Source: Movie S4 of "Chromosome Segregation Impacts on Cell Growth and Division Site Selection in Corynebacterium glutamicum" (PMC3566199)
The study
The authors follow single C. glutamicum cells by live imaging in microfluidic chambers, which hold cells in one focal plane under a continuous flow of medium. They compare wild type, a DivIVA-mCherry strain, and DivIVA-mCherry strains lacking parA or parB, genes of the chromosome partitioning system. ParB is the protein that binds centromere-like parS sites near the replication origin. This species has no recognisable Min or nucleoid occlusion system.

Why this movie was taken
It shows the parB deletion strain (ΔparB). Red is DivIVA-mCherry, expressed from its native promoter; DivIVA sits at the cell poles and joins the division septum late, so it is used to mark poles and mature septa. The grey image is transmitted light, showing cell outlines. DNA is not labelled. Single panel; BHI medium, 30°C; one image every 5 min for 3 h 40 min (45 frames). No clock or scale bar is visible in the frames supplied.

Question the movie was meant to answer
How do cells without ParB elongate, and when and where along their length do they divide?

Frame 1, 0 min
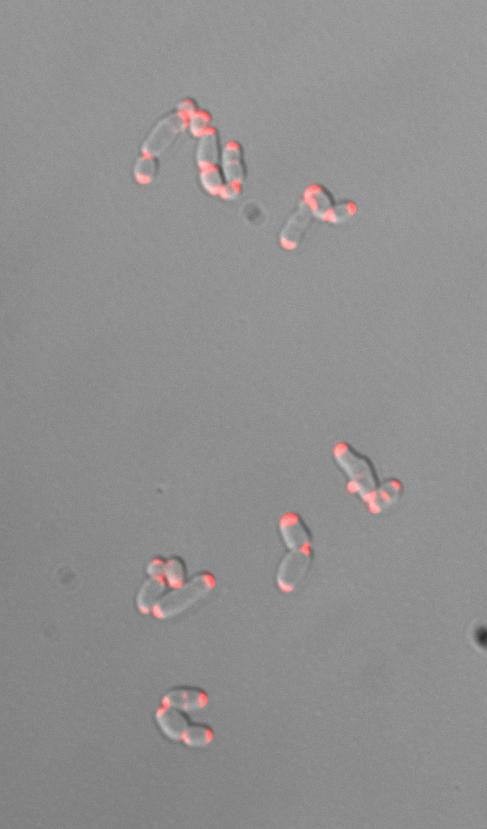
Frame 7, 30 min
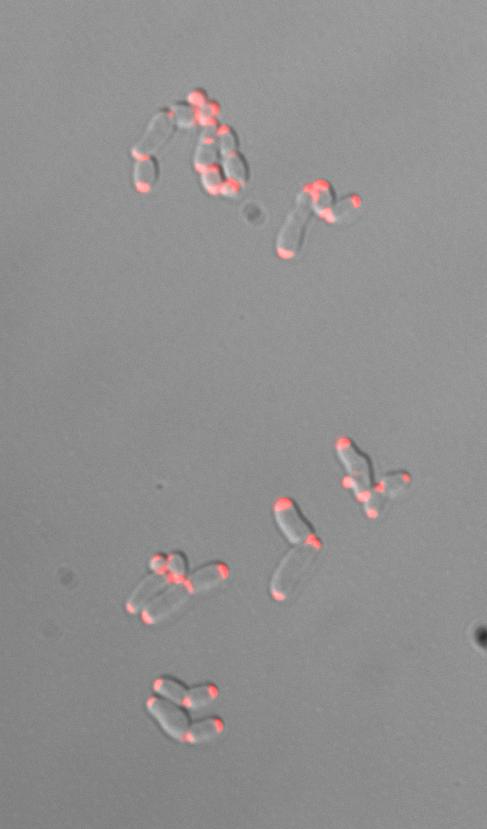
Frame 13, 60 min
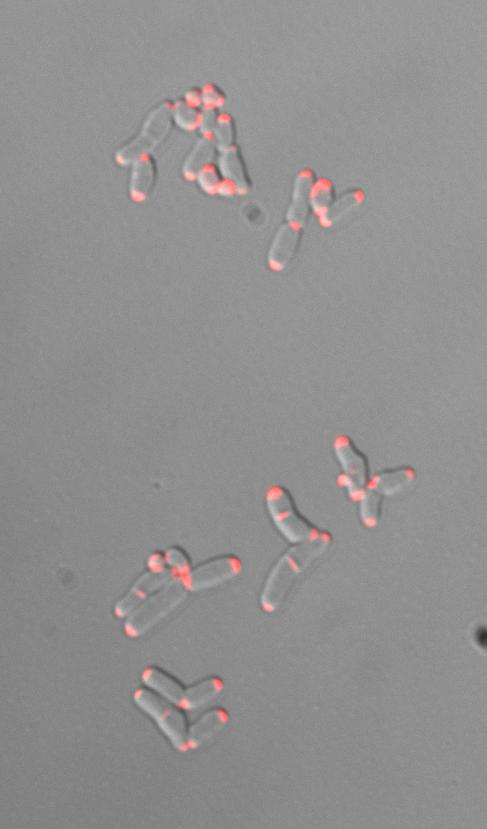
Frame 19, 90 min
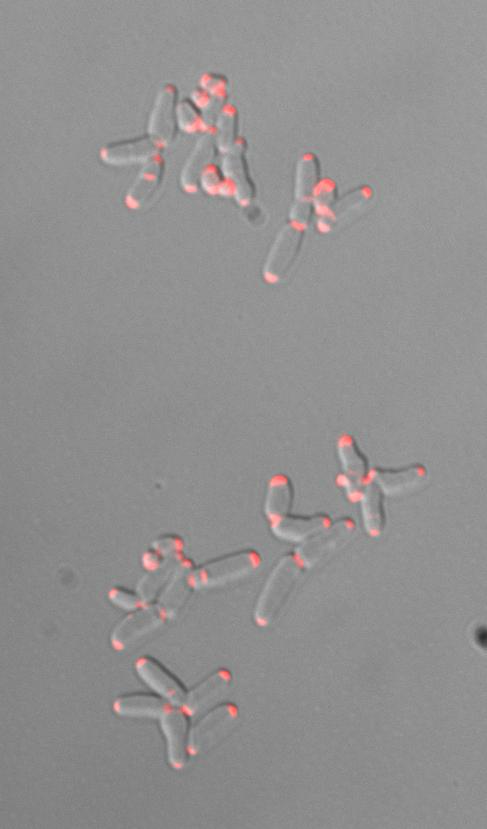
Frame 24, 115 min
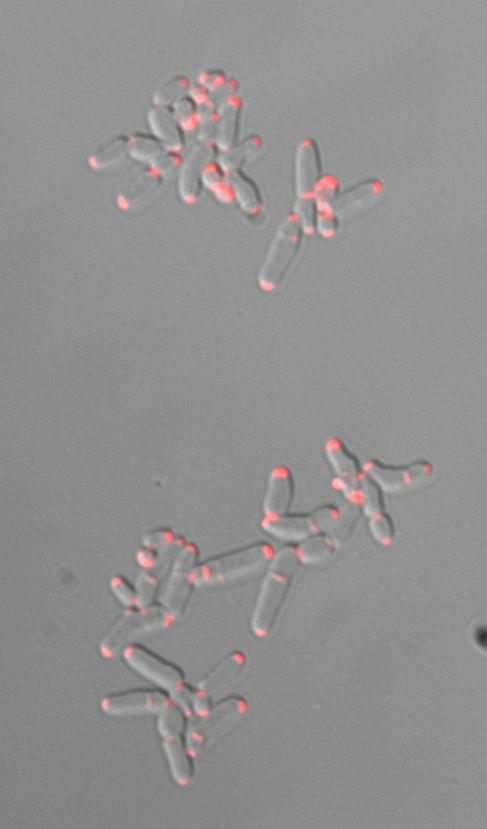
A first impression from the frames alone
The lineage with the brightest DivIVA pole grows and divides slowly, and twice leaves the shorter daughter at that pole. Frames: one outer pole carries one of the largest, brightest DivIVA caps from 0 to 220 min. The septum of 50-70 min lies about two-fifths of the way from this pole, and so does the slow septum of 135-165 min. After the first split, this cell is the last of the four daughters to gain a band. After the second, it shows no band by 220 min, while its sister is banded by 195 min and split by 220. By eye it also elongates much less between 75 and 125 min than the lower-half rod with a dimmer cap. Established: DivIVA recruits polar wall synthesis, so a bigger cap might be expected to mean faster growth. Inference: cap size here may record pole age or accumulated protein, not elongation rate. The cell may also have a damaged or incomplete chromosome that slows its cycle. The notes call this cell late but do not follow it as a slow lineage tied to one pole.

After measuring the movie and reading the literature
Short, slow cell line keeps a bright pole
In bacteria lacking ParB, one family that keeps an unusually bright DivIVA pole is born short and lengthens at half to two-thirds of its sisters' speed, and its speed falls within the normal scatter for cells of its length.

What cannot be tested comes first: DNA and new wall are unlabelled, red is clipped, and pole age before frame 1 is unknown. So cause is inference here.

What is seen is real, in one lineage. The upper cell of the isolated pair carries a large DivIVA cap at its outer end, and the cap-inheriting cell can be followed through three successive cells. In 2 of 2 divisions the septum lies at 0.39-0.41 of the length from that pole, so the cap daughter is short: 39-42 px against 50-56 px for sisters. In 3 of 3 matched comparisons it elongates more slowly, at 0.50, 0.64 and 0.52 of its sister's rate. It is the last of four cousins to form a band, and its descendant has none at the end while the sister is splitting.

Is the cap responsible? Among 27 delta-parB tracks, birth length goes with elongation (rho 0.58; 0.83 without two doubtful tracks), while cap signal does not, before or after correcting for length. A line fitted to 20 other growing cells predicts the focal rates to within 0.5-1.4 SD. A dim-capped cell is equally slow, and C1, with a comparable cap, sits on the line. The cap pole also extends in both septum windows. The simple reading is that off-centre septa make short daughters and short daughters elongate slowly, while the cap is a leftover that fades by about a third.

Several results go the other way. All three focal cells fall below the line, and U1 has the lowest normalised rate of 23 growers. Within eight delta-parB sister pairs, cap ratio tracks rate ratio (-0.93) and normalised ratio (-0.74, p 0.04). Over all movies the brighter-cap sister is slower in 10 of 14 pairs, 12 of 14 after normalising by length. Outside the focal family the effect is not graded with cap (rho 0.10 and -0.03), and normalising penalises longer sisters when growth is near linear. A modest old-pole effect remains possible.

The source paper (Figs 1-3, S1 and full text) reports variable rates, a size-based cycle, broad septum placement and repeated division near the same pole, but never measures caps. The nearest opened study, PMC8594916, finds faster elongation in longer-born C. glutamicum. PMC8872289 shows that ParB mobilises DivIVA, fitting a persistent cap without it. Mycobacterial work finds old-pole daughters faster, the opposite direction.

The observation stands. The reader's view that cap size does not report elongation is supported in this movie; pole age and chromosome damage stay untested.

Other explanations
1. Damaged or incomplete chromosome (about 15% as main cause; plausible for the residual). For: 28% anucleate cells and 10.5% of septa closing over DNA in delta-parB; Fig. 3 shows one such event. Against: 3 of 3 focal cells keep growing and 2 of 2 completed cycles end in division. Decisive test (DNA label in this lineage) cannot be run.
2. Excess DivIVA or old-pole age itself slows elongation (about 10%). For: the pair-level numbers above, including bright sister slower length-normalised in 12 of 14. Against: pairs share lineages, and normalising by length penalises the longer sister if growth is near linear. Outside the focal bright-cap pairs, the 5 remaining delta-parB pairs give cap vs normalised rate rho 0.10 (p 0.87), and 10 pairs over three movies give -0.03 (p 0.93), although 8 of those 10 still have the bright side slower. Test (cap amount unsaturated, wall label) cannot be run.
3. Slow cells concentrate DivIVA because they do not dilute it (about 5% as main cause; compatible with others). For: non-elongating A3 (36 to 38 px in 80 min) has a bright patch (13.8k), as do other round cells seen but not tracked. Against: of 2 tracked non-growers the other, C3, is dim (5.9k).
4. Artefact (<5%): clipping affects intensity, not pole positions; no duplicate or spliced frames among 45.

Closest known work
Nearest: PMC8594916 (opened, passages): C. glutamicum, including DivIVA-mCherry; longer-born cells elongate faster, growth asymptotically linear, old pole taken as saturated with a larger HADA-labelled area. Same length-rate relation; differs in being ParB+ and not asking about cap amount. Left as new: only one described delta-parB family with a bright cap.
PMC3566199 (source, opened): same movie; heterogeneous rates, size-based timing, repeated off-centre division at one pole; no cap measurement.
PMC8872289 (opened, passages): ParB mobilises C. glutamicum DivIVA, which forms stable polar clusters; fits a persistent cap without ParB; lineage growth not treated in the passages read.
PMC10714820 (opened, passages): M. smegmatis delta-parA has more old-pole DivIVA and faster elongation, more so in old-pole daughters; opposite sign.
PMC5871693 (opened, passages): mycobacterial old-pole daughter is larger and faster; opposite sign.
PMC11578582 (abstract opening only): E. coli old daughters elongate more slowly; same sign, different growth mode.

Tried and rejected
Cap brightness as a colony-wide predictor of rate: no relation (27 tracks). Inert bright pole: not supported, it extends in 2 of 2 septum windows. Pair-level cap/rate correlation: strong with the focal family, absent in length-normalised form without it. Doubtful tracks where poles merge: D3, D6 (main), K1a, M1 (S1); statistics are given with and without D3 and D6, and without the K1 pair. Automated segmentation not attempted in crowded transmitted-light images. Seeds were hand-placed and not blinded.

